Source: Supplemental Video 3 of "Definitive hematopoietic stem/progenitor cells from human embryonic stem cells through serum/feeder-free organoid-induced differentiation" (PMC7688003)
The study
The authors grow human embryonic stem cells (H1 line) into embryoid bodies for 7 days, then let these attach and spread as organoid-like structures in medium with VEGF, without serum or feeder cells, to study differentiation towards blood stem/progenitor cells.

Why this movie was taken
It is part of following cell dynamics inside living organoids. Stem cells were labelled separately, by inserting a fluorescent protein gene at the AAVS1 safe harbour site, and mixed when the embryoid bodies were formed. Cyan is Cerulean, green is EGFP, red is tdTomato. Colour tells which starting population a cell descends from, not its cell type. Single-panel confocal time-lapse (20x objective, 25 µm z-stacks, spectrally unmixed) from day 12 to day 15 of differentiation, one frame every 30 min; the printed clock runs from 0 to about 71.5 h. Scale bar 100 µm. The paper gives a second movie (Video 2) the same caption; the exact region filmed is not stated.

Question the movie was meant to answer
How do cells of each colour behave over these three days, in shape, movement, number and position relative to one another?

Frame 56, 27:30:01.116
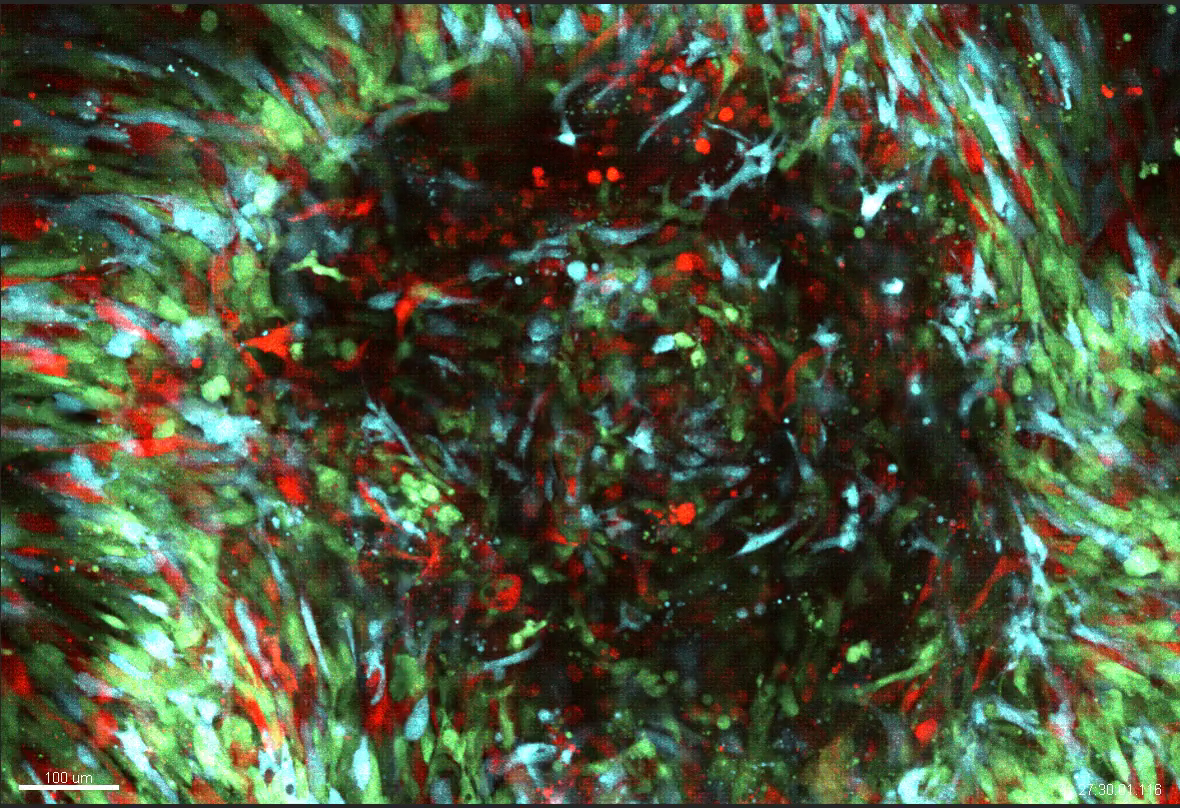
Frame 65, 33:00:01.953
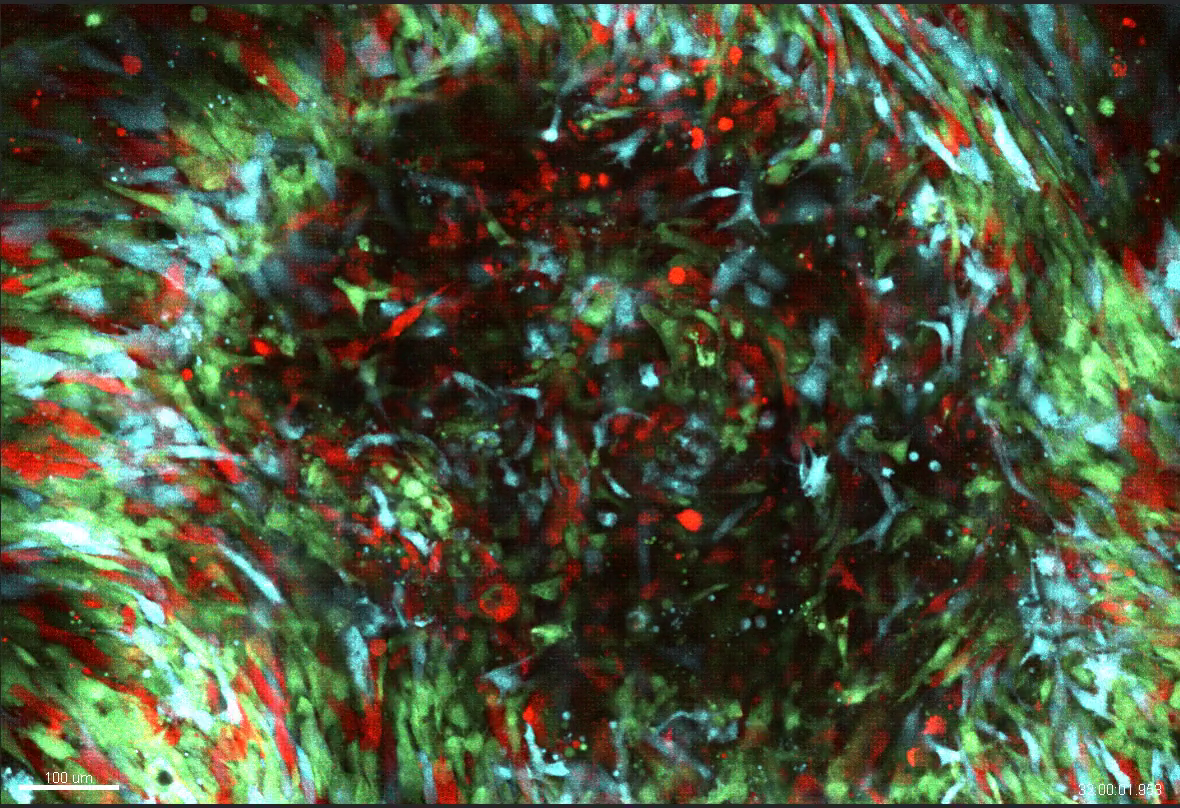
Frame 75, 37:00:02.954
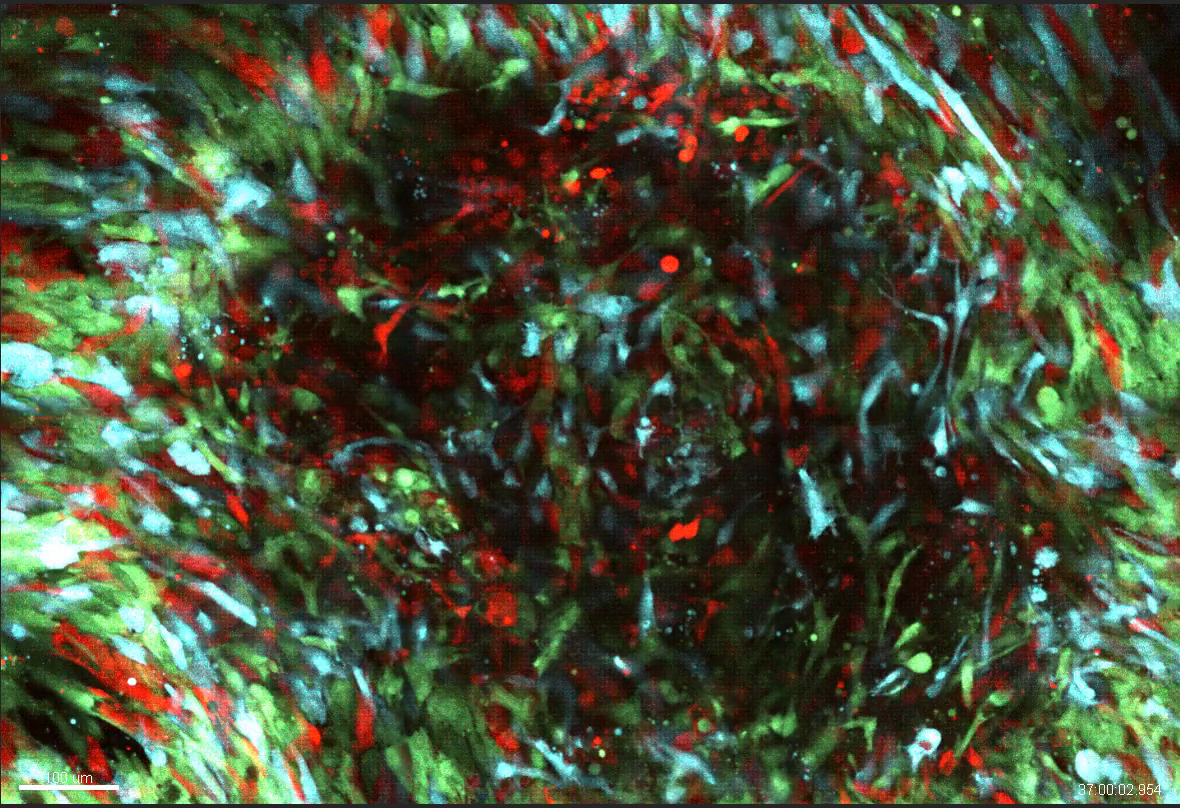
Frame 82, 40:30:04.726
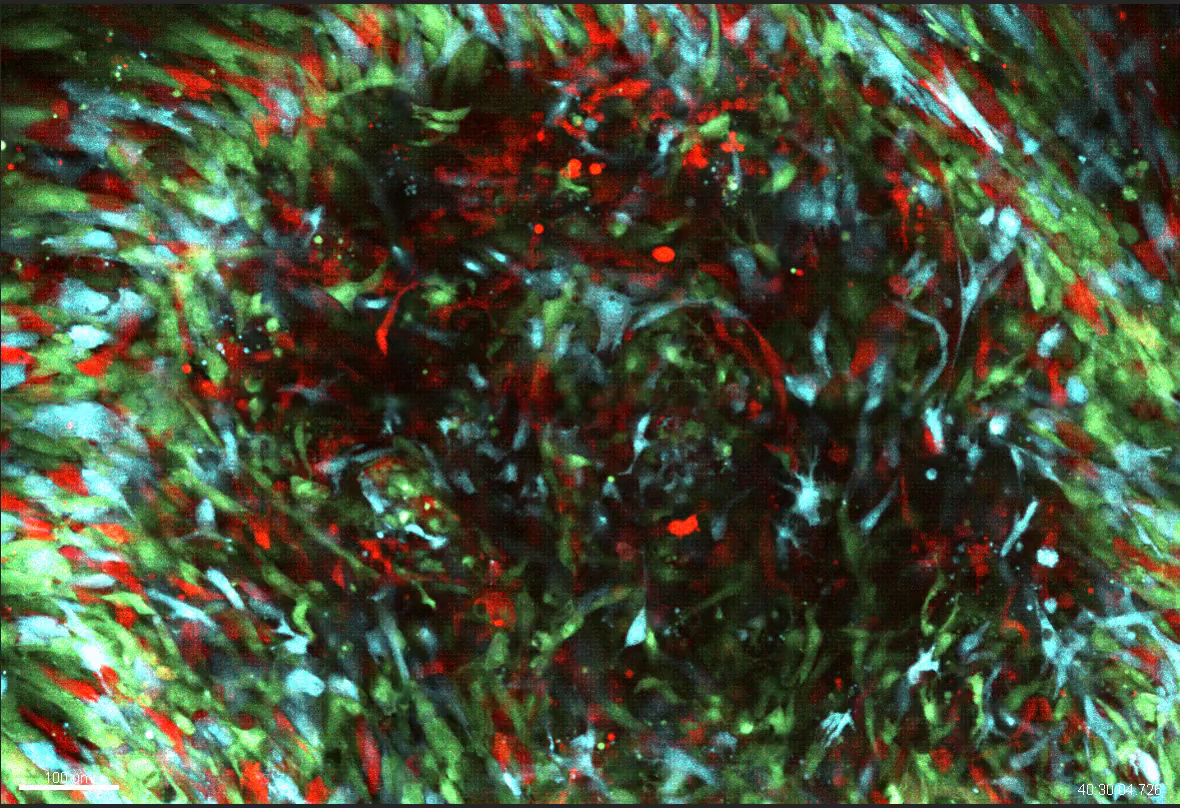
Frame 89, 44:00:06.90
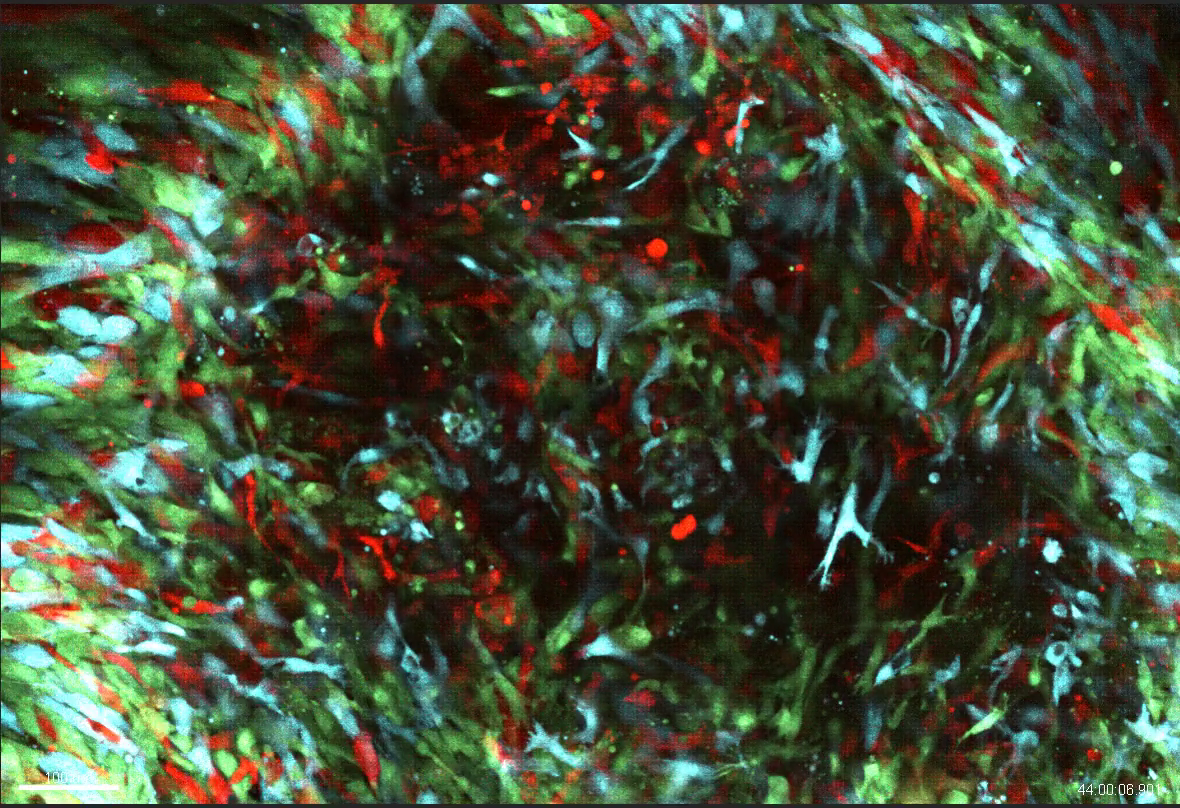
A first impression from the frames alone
A Cerulean cell carries a tdTomato core inside it while changing shape. Frames and notes show a Cerulean cell among small tdTomato bodies, then a rounded Cerulean cell with a tdTomato core, the core staying inside from about 35 to 38.5 h as the cell branches and compacts. Moving together through shape changes argues against chance overlap. Inference: clearance of a dead cell, entosis or uptake of a live cell would all fit, and each would link founder populations physically. It also warns that label alone can mislead lineage reading after uptake.

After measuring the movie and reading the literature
A roaming organoid cell eats a dying neighbour
In one event in one filmed stem-cell-derived blood-forming organoid, a very motile blue-labelled cell reached a red-labelled cell that was breaking into fragments, appeared to take a piece into itself, and carried that piece for hours while it shrank.

This rests on 1 clear event in 1 organoid. There is no side view, death marker, acid sensor or cell-type marker, so sealing, cause of death, digestion and host type are untested.

Near the lower right rim a red cell breaks up and a blue cell appears to eat part of it. The red (tdTomato) cell stays in place until about frame 61, rounds up at 62-63, becomes ragged and lies in fragments by 66-71. A very bright, amoeboid Cerulean cell reaches the debris, stretches an arm along it, curves round a fragment at 69 and holds a red body at its tip at 70. Half an hour later it is a smooth ball with a red core.

The core sits in a matching gap in the Cerulean signal (blue 85-101 inside against 242-246 or 224 around it at frames 72, 75 and 77). Cyan surrounds at least 90% of it in 11 of 14 frames measured; frames 74, 80 and 82 fall short, and the dip or redness is weak at 73, 76, 78, 85 and 86. The host branches, pinches, rounds up and travels well over 100 µm with the core. Field drift is too small to explain this; a static-bead control failed. Colour bleed is unlikely: the red appears where blue is weak, and single-colour controls look clean.

The first reader stopped early. The core is lost at 79, but a bright Cerulean cell with a red core is back at 83-86, to 42.5 h. Core diameter goes from about 9 to 5 µm, not smoothly (4.5 at 78, 6.0 at 83). That this is the same cell is inferred.

The reader left clearance, entosis and live-cell uptake equally open. The target had already fragmented and only a small piece was taken, so uptake of dying material is the best reading (about 0.8). Shape and speed suggest a macrophage; other cells can also eat corpses.

The paper discusses no engulfment in passages my searches returned. Fig. 5b appears to contain cells with foreign-coloured bodies that the legend ignores; Supplemental Fig. 4 was unavailable. There is no independent repeat: Video 2 is cropped away from this site. One weaker candidate lies elsewhere in this movie, and one in Video 2 came apart on inspection. My automated counts were unreliable.

The nearest opened paper shows human iPSC-derived macrophages eating apoptotic cells. Only the setting is new here. The two colours stayed separate, so the lineage warning would matter mainly for flow cytometry or low-resolution scoring; that is inference.

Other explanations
1. Chance overlap in z (0.05). For: a 25 µm stack shown as one panel. Against: the core moves with the host, has a near-complete cyan ring in 11 of 14 frames, and a dip in Cerulean. In a per-channel maximum projection a red body above or below would not lower the blue. A blended rendering could hide cyan behind red, and the projection type is not stated, so this is not fully excluded.

2. Red body stuck in a surface pocket, not sealed (0.1). For: frames 70, 74 and 76 show it near an edge or neck. Against: frames 71-73, 75, 77 and 84 show it surrounded.

3. Entosis or uptake of a live cell (0.03). Against: the target had already fragmented and the core is far smaller than a whole cell.

4. Uptake by a non-professional phagocyte, endothelial, mesenchymal or stem-like (about 0.2, within efferocytosis). Not excluded; such uptake is in print.

5. Unmixing or saturation artefact (0.02). Against: the core is where blue is low and unsaturated, and HeLa controls show negligible Cerulean in the tdTomato image. Of 34 dips in bright cyan, 22 were not red; the 12 red ones include this cell, and the rest lie largely in dense rim where red neighbours show through, so a red dip alone proves nothing.

6. Cell fusion: disfavoured, since the colours stay separate and the red shrinks.

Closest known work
Nearest opened: PMC8149813 (passages). Human iPSC-derived macrophages engulf apoptotic cells through MERTK, measured by flow cytometry and high-content imaging. Same: human pluripotent-derived cells eating apoptotic cells. Different: purified macrophages fed prepared corpses. Left as new: only the setting, one spontaneous event filmed between differently labelled populations in a haematopoietic organoid, with the host type unknown.

PMC9130280 (abstract only): iPSC-to-macrophage differentiation resembles yolk-sac haematopoiesis; supports the likely host type.

PMC5312255 (abstract only): iPSC macrophages share ontogeny with MYB-independent tissue macrophages.

PMC9537123 (abstract only): Muse, mesenchymal and neural stem cells phagocytose apoptotic cells. Same: non-macrophage uptake is possible. Different: cell types, no organoid.

PMC10820749 (abstract only): live zebrafish retina, Müller glia and microglia clear dying cells. Same kind of live event, different tissue and organism.

PMC11024195, epHero (abstract only): a fluorescent probe expressed in target cells tracks engulfment and acidification; the acid readout is what is missing here.

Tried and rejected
A different bright Cerulean cell, at about (810,540), had no red core. A first automated search returned nothing. A second used linear unmixing and gave many hits, but it missed the known event in all but one frame and scored saturated green as red, so its counts and rolled-channel null are discarded. A third found the known cell in 5 frames (71, 72, 75, 77, 84) of 52 Cerulean-host hits in main, and still mostly flagged red squeezed between neighbours in dense tissue. I claim no rate. The green-with-red-core candidate in Video 2 separates by frame 13, so a persistent ring of another colour over several frames can arise without engulfment; the Cerulean candidate at main frames 38-48 is possible but in dense rim. Tracking a green bead as a static control failed because it jumped between objects, so co-movement rests on whole-field drift only. The first core measurement leaked into background and was replaced, where f82 still failed.

